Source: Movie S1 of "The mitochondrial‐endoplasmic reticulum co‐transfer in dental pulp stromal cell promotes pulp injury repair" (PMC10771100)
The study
The authors injure DPSCs with the bacterial product LPS, culture them with healthy DPSCs, and study how mitochondria behave in these co-cultures and what this means for the injured cells.

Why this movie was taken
It is the live-imaging part of the basic description of the co-culture. Before mixing, mitochondria of healthy DPSCs were labelled with mito-mRFP (red), and DPSCs treated with 5 µg/mL LPS were labelled in the cytoplasm with CFSE (green, called CFSE-GFP in the paper). Red over green appears orange or yellow. It is a single-panel confocal view. The methods give a 15 s observation interval; the file has 200 frames but only about 17 distinct images. No clock or scale bar is visible, and total duration is not stated. Whether these cells are human or rat is not stated for this movie.

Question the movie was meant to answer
Where is the red mitochondrial label relative to the green-labelled cell, and does its position change over time?

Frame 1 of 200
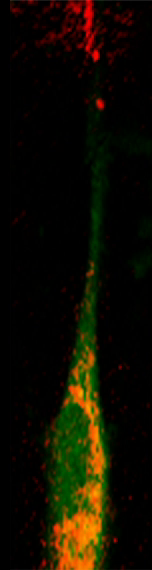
Two dental pulp stromal cells, fibroblast-like cells of the tooth pulp, appear to be in contact here. CFSE, which binds proteins throughout the cell, marks the LPS-treated one: a spindle-shaped body tapering into a long, thin process. Its far, dim part reaches a region rich in mito-mRFP, probably the edge of a healthy donor, and a still fainter CFSE thread runs on beside the mitochondria there, so the process may pass the donor, not end at it. Mitochondria normally travel along microtubules on kinesin and dynein motors. In other stromal cells they can also cross between cells through actin-based tunnelling nanotubes, as from bone marrow stromal cells to pulp-derived cells (PMC10472516), and support a recipient's respiration. LPS can provoke inflammatory signalling through TLR4 and damage mitochondria in dental stem cells (PMC12622442), so the co-culture probes whether healthy mitochondria reach injured cells.

The injured cell already contains abundant mito-mRFP, packed beside and below an oval, mostly mitochondria-free area that is probably its nucleus, and thinning out into the base of the process. The presumed nucleus has strong CFSE but little mito-mRFP, so this is not CFSE bleeding into the other channel. It resembles an ordinary perinuclear population, so if it came from donors, much of the transfer preceded filming; dye passing into a labelled donor, or reporter passing between cells, could give the same overlap. Two compact mito-mRFP bodies lie along the dim process near the presumed donor. They are candidates for mitochondria in transit, but one frame cannot show direction or a continuous channel.

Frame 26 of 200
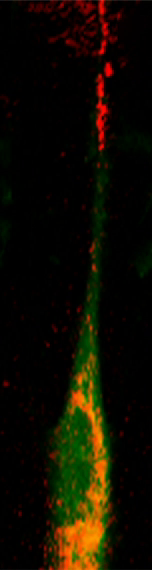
Mitochondria from the presumed donor now appear to extend toward the injured cell along the line of its process. Mito-mRFP, previously limited there to two compact bodies, forms a beaded file well into the dim outer part of the process, while the strand behind it in the donor looks thinner and broken. That fits mitochondria moving out in single file, probably carried by motors along microtubules inside a narrow extension; the earlier strand may even have advanced bodily, with more following. The file appears between one distinct image and the next, so its advance was not followed, and a strand coming into focus could look similar. The injured cell itself hardly drifts.

The file looks almost free of CFSE, but the process is itself very dim here, and CFSE on the file is only slightly lower than beside it and than before the file appeared. The mitochondria may therefore lie in the process, on its surface, or in a donor protrusion running along it. A stretch with only sparse specks still separates them from the perinuclear mitochondria, whose arrangement is largely unchanged. One compact body remains beside the file, but I cannot tell which of the original two it is.

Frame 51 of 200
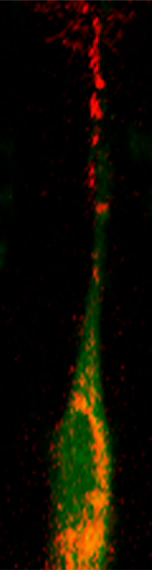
The train of mito-mRFP-labelled mitochondria is breaking into separate clusters and spreading further along the injured cell's process. The nearly continuous file has become spaced pieces. Beyond its former tip, a compact body now sits across the CFSE-labelled process, where only faint specks lay before. Motor-driven mitochondria typically move in runs and pauses at different speeds, which would string a file out like this, and fission could also separate the pieces. Nearer the donor the strand looks thicker again, perhaps because more mitochondria are entering.

The trailing pieces run along one edge of the faint process, supporting the idea of a donor protrusion lying beside it. The leading body overlaps CFSE, making it the best candidate so far for a mitochondrion inside the injured cell, though one lying on its surface could look similar. Its path was not followed, so it could also have come outward from the injured cell. The perinuclear mitochondria stay largely in place, with no clear sign of new arrivals joining them.

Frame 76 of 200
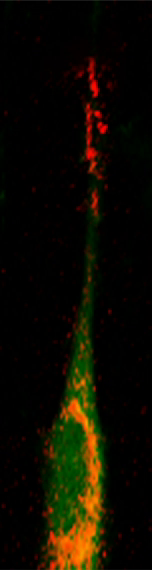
The mito-mRFP-labelled mitochondria are bunching along the injured cell's process rather than pushing further in. The rear of the train now lies closer to the injured cell, while its front is about where it was, so the trailing mitochondria have probably caught up with stalled or slower ones ahead. The branched network at the presumed donor's edge has almost gone. It had held its place while the strand changed, as a separate structure would. The train gains no label as it vanishes, so the donor drawing in that edge, or a focus shift, explains the loss better than mitochondria passing into the train.

The train now has a strand and a few beads side by side. At its front, an elongated piece overlaps faint CFSE near where the compact body lay; it could be the same mitochondrion reoriented. The faint CFSE thread seen from the start is now uncovered behind the train, supporting an injured-cell process that runs on past the presumed donor. Specks nearer the cell body have dimmed, and the perinuclear mitochondria are only slightly rearranged, so delivery to them is still not shown.

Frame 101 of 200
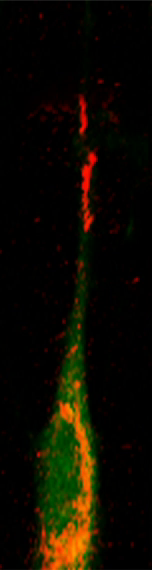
The mitochondria are closing up again and moving along the process toward the injured cell, with the rear travelling farther than the front. The rear strand keeps its length while shifting closer. Ahead of it, the scattered pieces have become one thicker, nearly continuous mito-mRFP strand, closing the gap to the former lead piece. The mitochondria may be piling up behind slower leaders, or fusing end to end, but contact alone would look the same. The side-by-side beads have probably joined this strand's rear end.

Faint mito-mRFP branches flanking the rear have shifted too, so the donor extension itself may be sliding or drawing in, rather than motors alone carrying the mitochondria inside it.

Both strands follow the midline of the CFSE-labelled process, and CFSE on the front strand matches that of the process there. The strand looks CFSE-poor only because the outer process is dim. The mitochondria are thus well placed to be inside the injured cell's process, but a donor extension lying directly above or below it would give the same overlap.

Within the injured cell, the perinuclear network has loosened into a clump and a strand reaching toward the process base. Only specks bridge the remaining stretch, so delivery is still not shown.

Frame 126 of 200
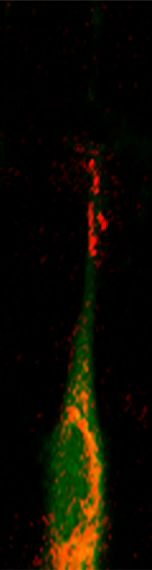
The whole train of mitochondria has slid closer to the injured cell's body, well beyond the cell's own slight drift. Its rear again travels farther than its front, so the gap between the two mito-mRFP strands narrows. The front strand also shortens, and a piece now lies beside it, perhaps split off or folded back as the train compacts. The train holds less label than before while the perinuclear network stays nearly as bright, so some mitochondria have probably left the focal plane. Sparse mito-mRFP specks flanking the rear moved with it, favouring a donor extension that slides or contracts as a unit over motors carrying individual mitochondria.

No clear mito-mRFP trail remains behind the train, while a faint CFSE thread still extends past it. The carrier may therefore be a detached fragment, or its link to the donor may be out of focus; a donor at the process tip now looks doubtful.

Most of the train again lies on the process, with CFSE close to that of the process there; only the piece beside it has clearly less. A nearly mitochondria-free stretch separates it from the cell body. There, the perinuclear clump and strand now form an arch at the nuclear edge, probably local remodelling rather than delivery.

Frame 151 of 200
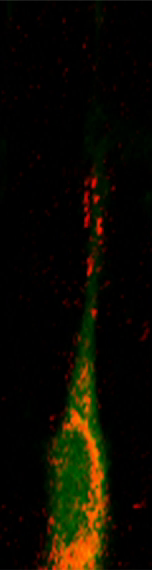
The mitochondrial train has broken up, and its front pieces have moved closest yet to the injured cell's body. The two compact mito-mRFP strands are now short pieces strung along the process. Rear and front advance by about the same small distance, less than the rear moved before, so the compaction has stopped and this step does not separate sliding of a carrier from motors moving the pieces. The train has lost about two fifths of its label while the perinuclear network has not dimmed, so bleaching cannot explain the loss; pieces have probably left the focal plane, and some of the breaks may come from that, not from fission.

Toward the rear, the pieces form two files. One lies on the CFSE-labelled process, and the other runs alongside it, almost free of CFSE. The outer file is the clearest sign yet that some mitochondria travel beside the process, perhaps in a donor extension, while the inner file could be within it; entry remains unproven. Farther ahead, a small body overlaps brighter CFSE in the formerly sparse stretch. It is a good candidate for a mitochondrion inside the process, but a faint speck lay nearby before and may only have brightened.

The perinuclear arch has reshaped slightly, with no visible arrivals.

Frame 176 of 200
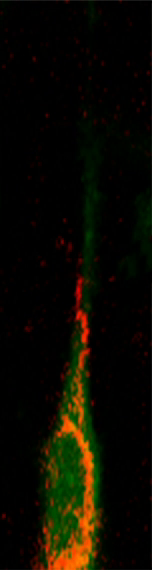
The mitochondrial train has reached the base of the injured cell's process, its closest approach to the resident network so far. The scattered pieces and two files have given way to a nearly continuous, kinked mito-mRFP strand. Rear and front have both advanced nearly the length of the presumed nucleus, the largest step yet and far beyond the cell's slight drift, while the bright part of the train keeps its amount of label. The same mitochondria therefore seem to have moved together, either on motors along microtubules or within a carrier that slid as a whole, and drew closer end to end; contact or fusion would look the same.

The rear lies along the edge of the process with little CFSE overlap, while the front overlaps CFSE as strongly as the surrounding process allows and comes close to the finer mitochondria above the nucleus. This is the best candidate yet for delivery, but a donor extension lying over the cell could look similar, and resident mitochondria already occupied the process base, so meeting them does not prove entry or fusion.

Behind the train, the CFSE-labelled process is almost empty of mitochondria, further weakening my idea of a donor supplying them from its tip. The perinuclear arch largely persists.

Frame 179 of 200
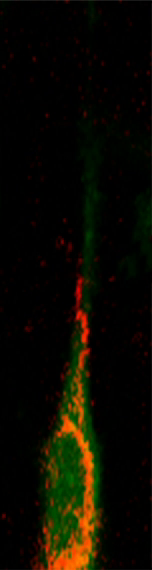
The mitochondria and the injured cell show no change over this interval: every mito-mRFP piece keeps its place and shape. The file holds each recorded image for 25 frames, so this is the same moment repeated and does not show that transport has paused or that the mitochondria have docked.

The unchanged view does refine where delivery might be happening. The compact strand ends just above the process base, and the link from there to the perinuclear arch consists of finer, broken mitochondria with CFSE-labelled cytoplasm on both sides. That position suggests these finer mitochondria lie within the injured cell, although a projection through its depth could look alike. Similar fine mitochondria occupied this stretch before the train arrived, so they are more likely residents than arrivals that have spread out, and the bridge may not belong to the train.

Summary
The pair tests whether healthy dental pulp stromal cells can pass mitochondria to an LPS-injured neighbour. The injured CFSE-labelled cell already holds a dense perinuclear mito-mRFP population at frame 1, while a mito-mRFP-rich region, presumably donor, lies along the far, dim part of its process, which continues past it as a faint thread. By frame 51 a beaded train of mitochondria extends from that region along the process. The train compacts into two strands by frame 101, and the donor-like region behind it has nearly vanished. By frame 151 it has broken into pieces nearer the cell body, with less than half the label it had at frame 101. At frames 176–179 a kinked strand lies just above the process base. Motor-driven transport along microtubules, or sliding and retraction of a donor extension, could each explain this. The perinuclear network only remodels, without visible arrivals. The file contains eight distinct images, each held for 25 frames; if they are 15 s apart, all this took under two minutes, but the movie shows no clock.

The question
Partly answered. The position of the mito-mRFP label clearly changes: one population starts on or beside the outer part of the injured cell's process (frame 1), extends further along it (26–51), and advances (101–151) to near its base (176). From frame 76, when the train's rear is first clear, that rear travels about two nuclear lengths; the cell drifts under a fifth of one. A second population overlaps CFSE around the nucleus from the start and largely stays there, without brightening. Net movement toward the injured cell is therefore well supported. Entry is not. Much of the train lies on the midline of the process at frames 76–126 and carries as much CFSE as the dim process does there, which allows entry but does not prove it without depth. Other pieces clearly run beside the process (frames 51, 151, and the rear at 176). Donor origin, an intercellular channel and functional benefit are not shown.

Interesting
First, the injured cell is rich in mito-mRFP before the train arrives, as is the cell in the paper's 10 µg/mL LPS movie, where a train also approaches the cell body. Extensive earlier transfer is possible, but so is a labelled donor taking up CFSE, or reporter leakage. The overlap is certain, its origin is not. Genetically distinct donor mitochondrial DNA and dye-only controls would test it.

Second, the train changes its manner of moving. Up to frame 126 its rear outruns its front and it compacts; then both ends advance equally, slowly at first and in the last step by nearly a nuclear length, with its label conserved. Leading mitochondria may stall and then be released, or a carrier may contract and then slide. I am fairly confident of the pattern, not the cause. Faster imaging with nocodazole or myosin inhibition, and photoactivated single mitochondria, would separate motors, contraction and fission.

Third, some mitochondria lie on the process and others beside it, most clearly as two files at frame 151, as their apparent source disappears. A donor extension wrapping the process, possibly severed, would place mitochondria both over and beside it; a mixture of entered and outside mitochondria would too. Confidence is low without depth. Membrane labels for each cell, with z-stacks or correlative electron microscopy, would decide.

